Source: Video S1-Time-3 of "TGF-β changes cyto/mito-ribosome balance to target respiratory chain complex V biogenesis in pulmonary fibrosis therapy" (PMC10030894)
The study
The authors use patient blood, a bleomycin mouse model and cultured lung cells to ask how the growth factor TGF-β relates to the mitochondrial respiratory chain complexes, and to cytoplasmic and mitochondrial translation, in pulmonary fibrosis.

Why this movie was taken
It is the third of five time-lapse movies (a matching set of five is labelled 3D) showing mitochondria by structured illumination microscopy (OMX, ×60 oil objective). The cells are most likely A549 human alveolar epithelial cells, treated with different concentrations of TGF-β1 for 48 h. The caption does not give the concentration for this movie; the five movies probably form a dose series, but this is unsure. Green is mitochondria; the text does not say what the blue label is. Single panel; the printed clock runs from 0 to 60 s, with about 59 distinct frames, so roughly 1 s apart. Scale bar 10 µm.

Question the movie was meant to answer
What shape and arrangement do the mitochondria have in a cell from this TGF-β1 series, and what do they do, if anything, over one minute?

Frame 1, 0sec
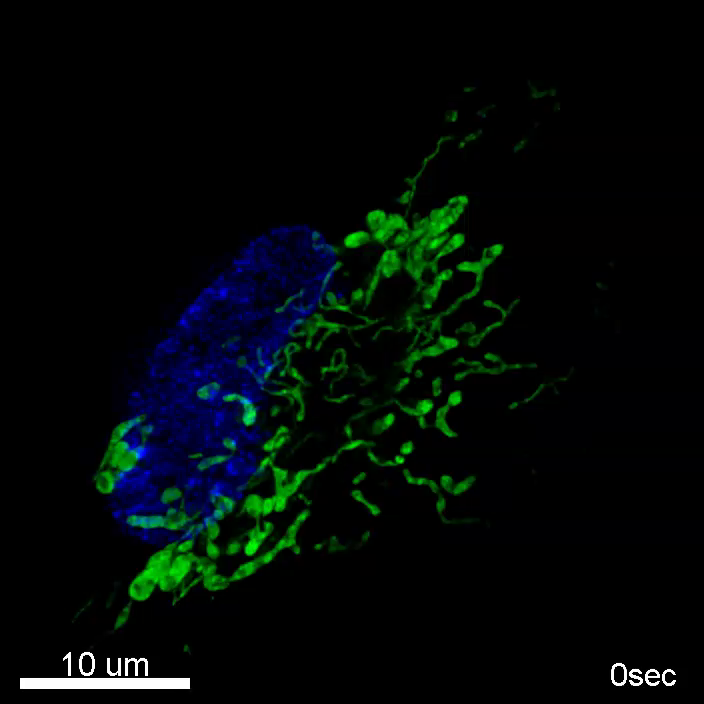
The system is the mitochondrial population of one cell, most likely an A549 alveolar epithelial cell, after 48 h with TGF-β1 at an unstated dose. Mitochondria normally form tubules that fuse (mitofusins, OPA1), divide (DRP1) and travel on microtubules, while their respiratory chain, built from nuclear- and mitochondrially encoded subunits, drives ATP synthesis. The study asks whether TGF-β disturbs that machinery; this movie tests whether shape and motion over one minute reflect it.

The population is in a mixed, partly swollen state. Slender, curled and branched tubules, roughly 0.3–0.4 µm wide, persist beside the nucleus (the oval second label, probably a DNA dye), but many mitochondria near both nuclear ends are thick clubs and globules of about 1 µm or more. Several tubules carry bulges along their length, and a few bodies have dim centres, as expected of rings, cups or swollen organelles whose interior excludes the marker. Most mitochondria crowd one flank of the nucleus, perhaps around the microtubule-organizing centre, with few reaching the periphery; those overlapping the nucleus probably lie above or below it.

Swelling could reflect osmotic or respiratory stress, impaired division, or light damage. Without an untreated cell here, I cannot assign it to TGF-β1, and shape alone does not report respiration.

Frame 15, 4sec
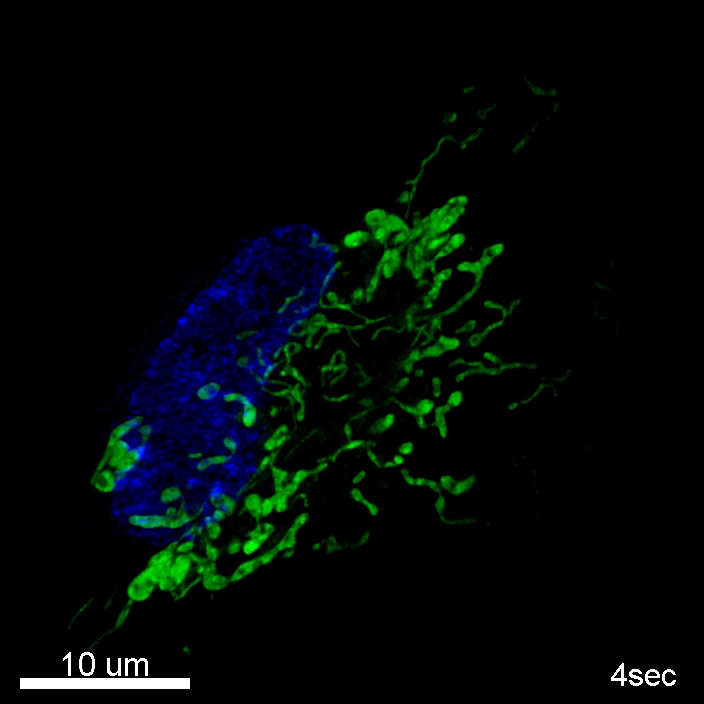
The mitochondria keep their overall arrangement while individual tubules flex and make contacts, so the swollen state is steady over these four seconds and the organelles are not frozen in place. The clubs and globules at both nuclear ends hold their size and position, whereas slender mitochondria do most of the moving. Beyond the lower nuclear cluster, a peripheral mitochondrion's thin tail of roughly 2 µm, pointing away from the nucleus, becomes much clearer. A dim trace already follows the same path at 0 s, so the tail more probably filled with marker-bearing content or came into focus than grew out from nothing.

At the opposite end, the long peripheral tubule starts with a small gap between its tip and a fragment beyond it, and by 4 s the two are linked. This contact is possibly a prelude to fusion; overlap in depth could mimic it, and only exchange of contents would prove fusion. Over the nucleus, a globule and a rod share a curved neck that is present from the start, so they are probably two swollen parts of one mitochondrion. I see no clear division.

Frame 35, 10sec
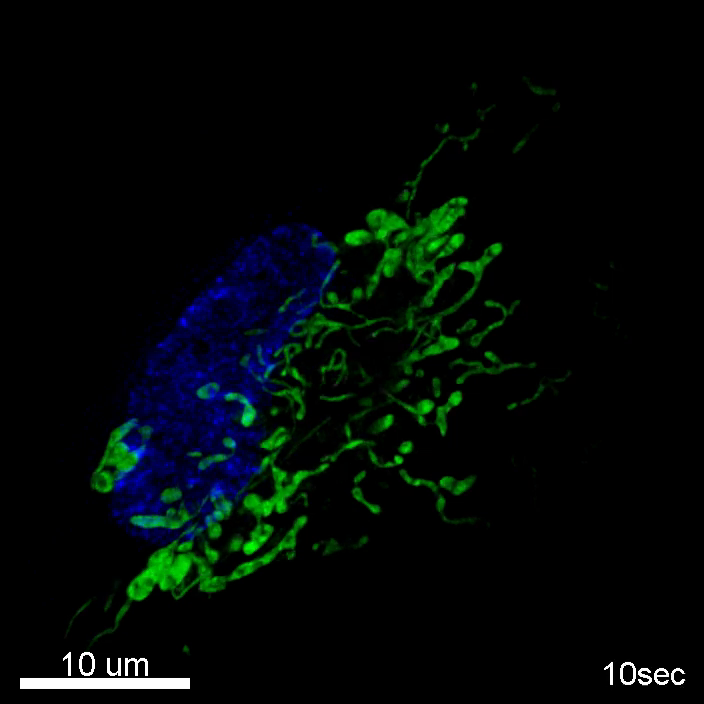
The slender mitochondria keep extending and touching one another, while the swollen ones stay put and neither shrink nor divide. Beside the nucleus, a very thin, straight tubule lengthens by about 1 µm over six seconds, slow and linear enough for a motor drawing it along a microtubule, though tilt into focus could contribute. Beyond the lower nuclear end, the tail noted earlier persists but is now thicker and bent, so mitochondrial material has probably followed the thin leading strand.

At the opposite end, the long peripheral tubule remains joined to the fragment beyond its tip, making a chance overlap less likely, and a small globule moves about 0.7 µm to lie against it. On the outer side of the lower cluster, a short fragment closes the gap to a dumbbell-shaped neighbour. These look like tethering or early fusion, but membrane merger remains unproven. Transport therefore still works locally; the globules' immobility may reflect bulk, crowding or anchoring.

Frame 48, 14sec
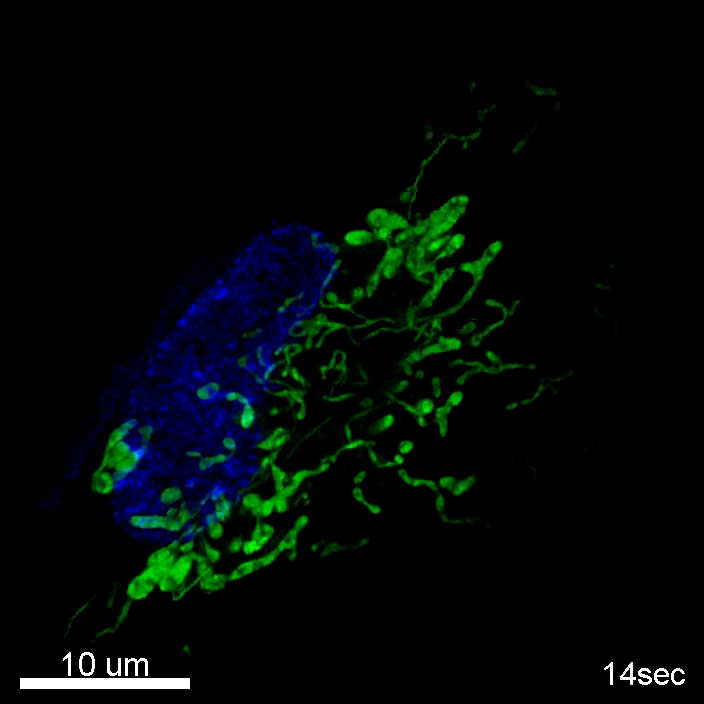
The mitochondria are making contacts that can be undone, while the swollen bodies remain fixed, so the activity so far looks more like local probing than a lasting rebuilding of the network. At the upper periphery, the small globule that had come to lie against the long tubule has moved away by almost 1 µm. That weakens my earlier suggestion of early fusion for this pair: it was more likely a passing encounter or a brief tether, although fast "kiss-and-run" fusion is known in other cells. The tubule itself keeps its length and its kinked course.

Beyond the lower cluster, the thin tail is slightly shorter and hooked at its tip, so extension has stopped and probably partly reversed, as opposing motors or elastic recoil could cause. Over the nucleus, the globule and rod keep the curved neck they have had from the start, and a small fragment lies just off the rod's end without proof of fusion.

The faint haze of the second label outside the nucleus appears abruptly and is probably a reconstruction or motion artefact, not DNA release.

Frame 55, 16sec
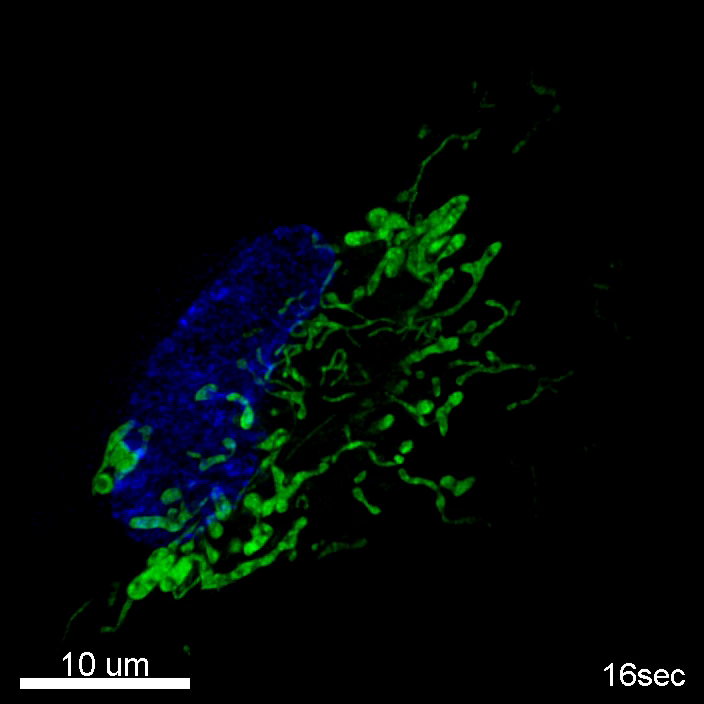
The mitochondrial population mostly holds its state over these two seconds, but one long tubule loses its link to a neighbour. On the outer side of the nucleus, a tubule that ran up to the base of a globule's thin strand fades within one step to a dim, short blur, and the strand's tip now points inward alone. A break in contact would fit, but so abrupt a dimming is equally what a tubule dropping out of the focal plane would give. The clubs and globules keep their places, and no tubule clearly divides or fuses. The upper peripheral globule has drifted roughly another 0.3–0.4 µm from the long tubule, which supports a passing encounter rather than lasting fusion. Over the nucleus, the globule and rod keep their curved neck, as expected of one continuous mitochondrion.

At the far nuclear flank, a swollen mitochondrion shows a sharper rim around its dim centre. It was already ring-like, so this is probably a small rotation or focus change rather than new swelling. The rim fits a cup, a closed loop or a swollen body with marker confined to its edge.

The second label's haze outside the nucleus has largely vanished within a frame, strengthening the artefact reading; the nuclear outline is unchanged.

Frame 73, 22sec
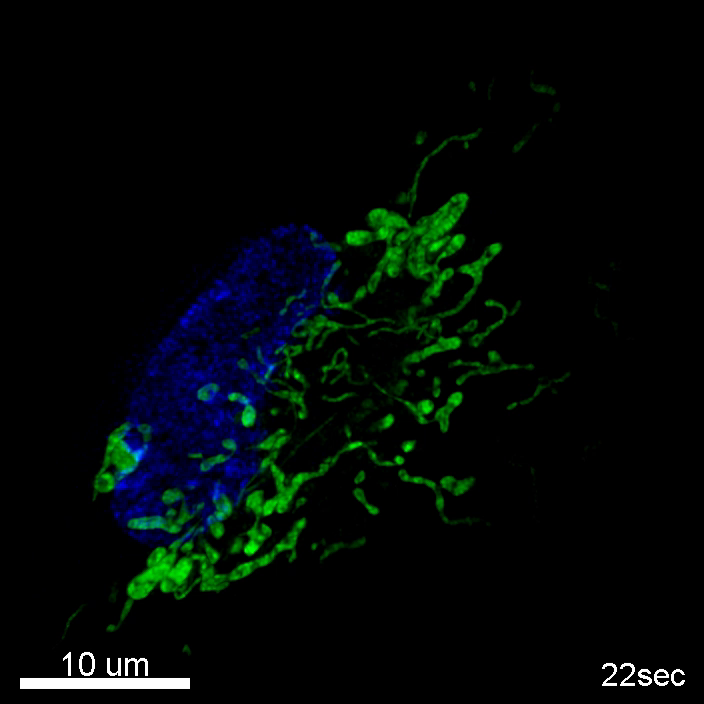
The slender mitochondria are again reaching out while the swollen ones mainly change shape in place. The clearest growth is in the thin strand drawn from a globule on the outer side of the nucleus: its free tip advances about 1.2 µm toward a group of curled tubules and nearly touches a faint curl there. At roughly 0.2 µm/s along a straight path, a motor pulling on a microtubule is plausible, although tilt into focus could add to it. On the far flank, the ring-like mitochondrion puts out a fine tail of about 0.5 µm away from the nucleus.

In the lower cluster, the narrow bridge between a globule and the swollen body beside it, present from the beginning, becomes thinner and more sharply defined, so the two are more likely connected than newly tethered. Over the nucleus, the lower part of a bent, two-lobed mitochondrion rounds from about 0.8 to 0.9 µm across while its waist stays near 0.35 µm; this is reshaping without progress toward division.

Beyond the lower cluster, the hooked tail withdraws another 0.3–0.4 µm, strengthening the case for reversed extension. Net swelling or fragmentation is not evident.

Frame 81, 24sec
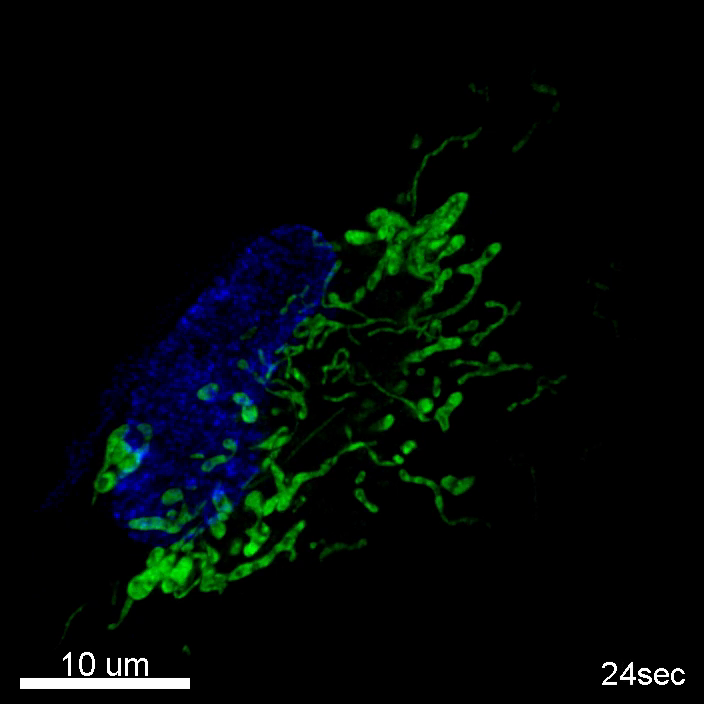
The globule's thin strand has now reached the curled tubules beside the nucleus: its tip meets the faint curl that has lain there from the start, making one continuous line. Whether this is a touch, a tether or early fusion cannot be told from shape.

Over the nucleus, the bent two-lobed mitochondrion shortens from about 2.6 to 2.2 µm, mostly in one step, while its lobes round up and its projected area hardly changes. Recoil of a stretched tubule or rotation toward the viewing axis would fit better than DRP1-driven constriction, which should end in separation; the lobes stay joined.

The very thin straight tubule beside the nucleus is about 0.6 µm longer, consistent with renewed pulling along a microtubule, though tilt into focus remains possible. At the upper periphery, the small globule drifts roughly another 0.3–0.4 µm, so its contact with the long tubule has not re-formed, while a thin forked mitochondrion farther out comes to touch a small neighbour. The far-flank ring keeps its dim centre, and the tail below the lower cluster is nearly still. The second label's haze returns abruptly without nuclear change, again suggesting an artefact.

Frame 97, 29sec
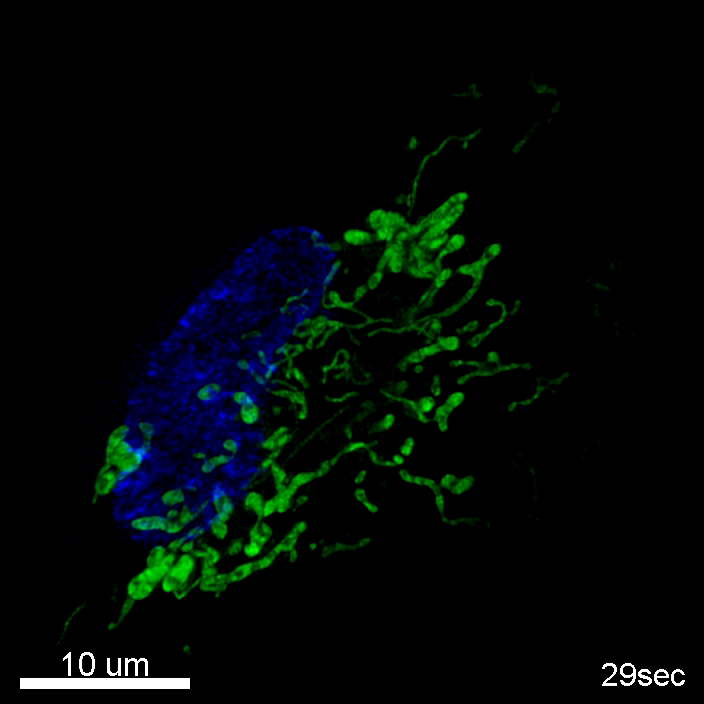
The thin strand from the globule lets go of the curled tubules: its tip pulls back by about 1 µm, leaving the faint curl behind where it had lain before the contact. Retraction after a short touch, about four to six seconds long, is the simplest reading, and no constriction of the strand precedes it, so there is no reason to credit DRP1-driven division. Motor release with recoil would produce this, though the tip dipping out of focus would look similar.

Other contacts persist. In the lower cluster, the bridge between globule and swollen body remains, and the bent mitochondrion over the nucleus keeps both lobes joined. On the far flank, the free arm of the thick, curved club grows shorter and blunter, as a swollen tubule drawing itself toward a sphere would.

The thin straight tubule gains a further 0.3–0.4 µm, so its outgrowth continues slowly. At the outermost periphery, a very fine mitochondrion stretches to about 2 µm alongside a small fragment. The second label's haze fades again while the nuclear outline stays intact.

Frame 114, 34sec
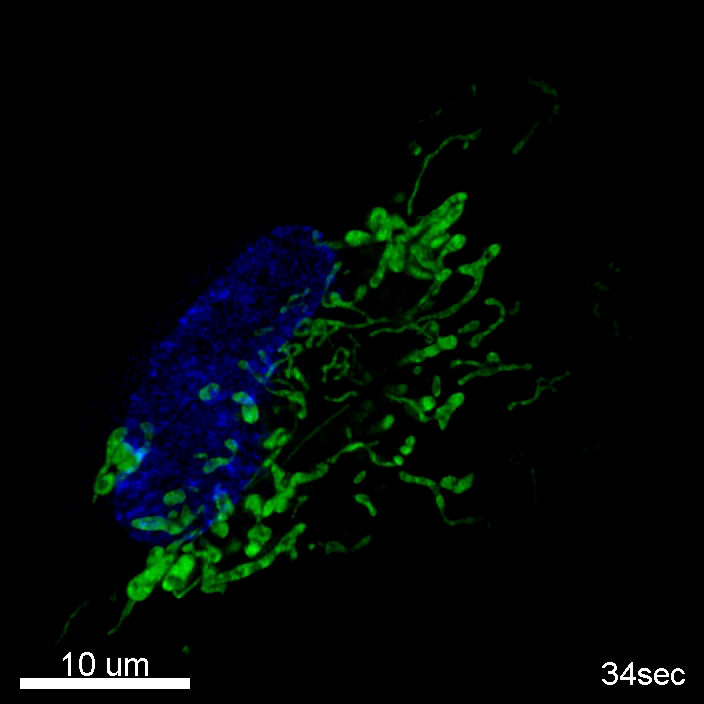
The mitochondria keep making and moving fine processes, while the swollen bodies still do little beyond reshaping in place. At the upper periphery, a very fine mitochondrion leaves the small fragment it lay beside and appears roughly 2 µm nearer the cell's centre four seconds later. About 0.5 µm/s is compatible with motor transport on a microtubule; the strand is dim, so its identity between steps is probable rather than certain. The small globule nearby shifts about 0.4 µm back toward the long tubule without clear contact, which suits opposing motors or a loose tether.

Beside the nucleus, the globule's strand stays withdrawn from the faint curl, so its earlier touch was brief. In the lower cluster, a small fragment draws out into a thin strand of about 1.5 µm, and a rod at the nuclear edge carries a clearer, straight extension along the nucleus. Motor pulling fits their straightness, though tilt into focus could add to it. The tail beyond this cluster straightens and lengthens slightly, so its withdrawal has not continued. Nearby, a peripheral rod bends into a bulb with a fainter, narrower middle; division is possible but unproven.

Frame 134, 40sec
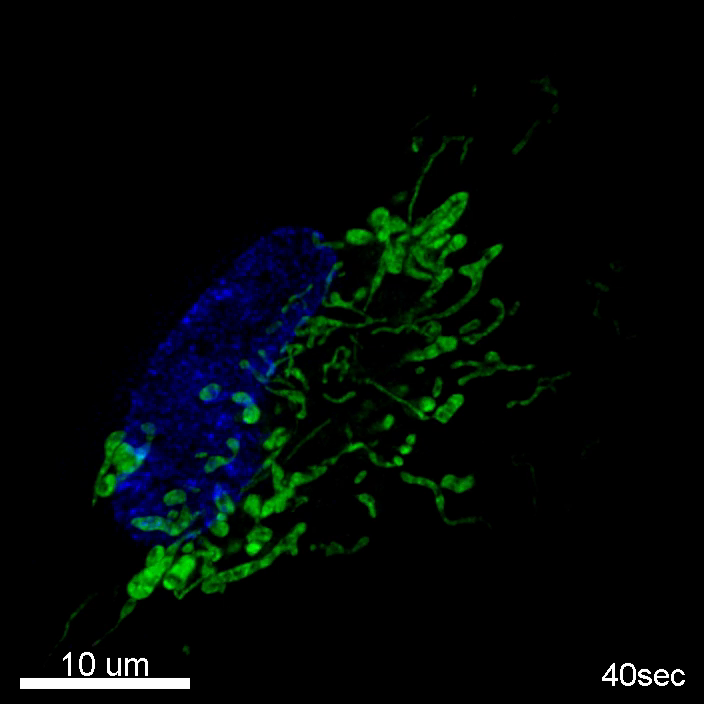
The slender mitochondria are extending, withdrawing and parting, while most globules keep their places. In the lower cluster, the thick rod separates from the thin branched tubule that continued it outward: by about 36–38 s the rod's end curls back beside a bead on the tubule, and the two ends then slide past each other. Division is possible, but parting of two overlapping mitochondria would look the same.

The globule's strand beside the nucleus regrows about 1.5 µm and meets the faint curl again, so the contact is repeatable. Next to its globule, a forked swollen mitochondrion draws in its foot and becomes a plump oval, a clear case of local rounding.

Late in the interval, the very thin straight tubule loses roughly 1.3 µm from its outer end. This suggests recoil or minus-end-directed pulling, but so sudden a loss could also be the tip leaving focus. Meanwhile, a mitochondrion at the upper cluster extends its tapered tail by about 1.2 µm toward the tubules below. Below the lower cluster, the tail lengthens by about 1 µm with a bulge near its base. At the upper periphery, the long tubule's tip folds sharply without clearly detaching.

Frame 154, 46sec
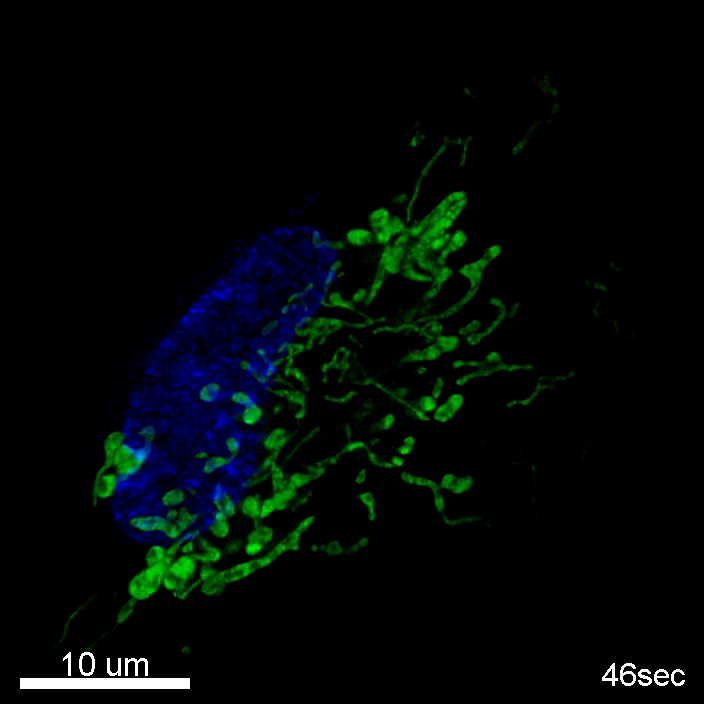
The slender mitochondria are still trading extension in one place for withdrawal in another, while the swollen bodies hold their ground. In the lower cluster, the long, fairly thick tubule changes its blunt outer end into a tapered tip and gains almost 1 µm, mostly in the later seconds. Its body stays put, so a pull on the leading tip, probably by a motor on a microtubule, fits better than drift of the whole organelle. Beyond that cluster, the fine tail lengthens by another half micrometre or so. The branched tubule's freed end now lies as a fine point alongside the rod it left.

The very thin straight tubule beside the nucleus loses roughly another 0.8 µm, more gradually than before, and its remaining shaft brightens. That favours real withdrawal, with contents packed into a shorter tube, over its tip simply leaving focus. The upper cluster's tapered tail also shortens, by about 0.6 µm.

At the upper periphery, the fine strand that travelled inward comes to lie against the small globule at about 44 s. The fold in the long tubule looks thinner, so separation is possible but a dip out of focus is equally plausible. I see no net swelling or fragmentation.

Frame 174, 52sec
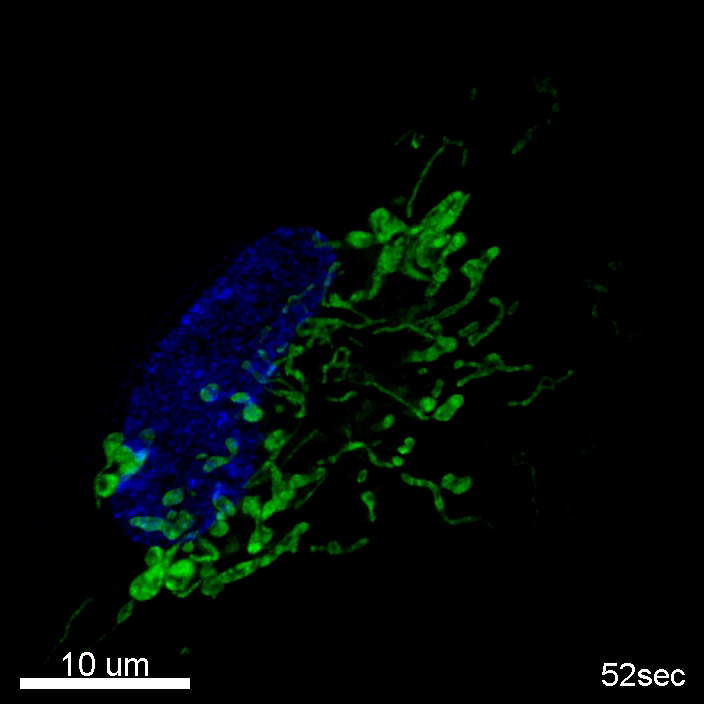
The slender mitochondria continue to swap extension for withdrawal, and the swollen bodies stay anchored. The clearest gain is in the lower cluster, where a small fragment below the thick rod draws out into a straight, thin tubule, from about 1.4 to 2.5 µm, with its tip arriving at the rod's blunt end. Motor pulling along a microtubule is plausible, and whether the tip joins the rod is unclear. Just above, the branched tubule's freed end pulls away from the rod and rounds into a small bead, confirming that the two are apart.

The cluster's long tubule goes from tapered to blunt, pulling back about 0.6 µm within the first two or three seconds. Its recent advance was therefore temporary, as expected if a motor let go and membrane tension rounded the end. The globule's bridge to the swollen body persists, favouring a stable connection.

At the upper periphery, the long tubule's folded end comes away with a visible gap at about 48 s; the fine strand stays against the small globule. The upper cluster's tapered tail now lies against the rod below, without proof of fusion. On the far flank, the cup closes into a ring with a darker centre, suggesting curling or reorientation.

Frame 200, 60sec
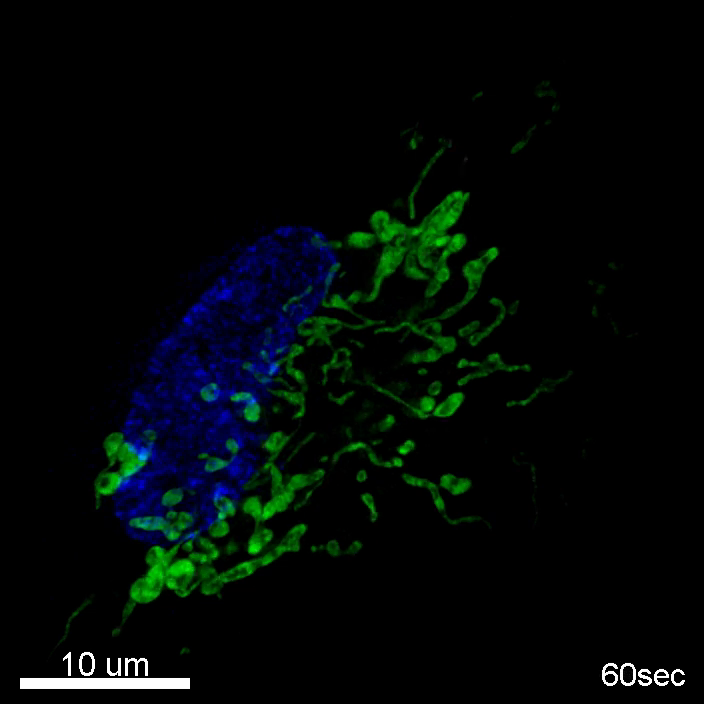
The slender mitochondria finish the minute still remodelling, now mainly by withdrawal and rounding. Beyond the lower cluster, the tail loses about 2.4 µm, and the bulge near its base gives way to a thicker strand with a small bead at the end. Retraction with redistribution of its contents would explain both, though the fine tip may have left focus. Next to it, an elongated swollen body rounds up behind a narrower neck, probably through membrane tension; I cannot tell whether division follows.

In the lower cluster, the bead at the end of the branched tubule is left behind as the tubule withdraws, with a clear gap from about 54 s. This is the best candidate for division here, though a link too thin or too deep to see could remain. At the upper periphery, the detached end of the long tubule fades from view. A peripheral strand's side loop collapses. The far-flank ring keeps its dark centre.

Over the minute, swollen globules keep their places while thin tubules extend, retract and touch, so motility persists without clear net swelling or fragmentation. Whether TGF-β1 caused this form, or altered respiration, needs the dose series and functional measurements.

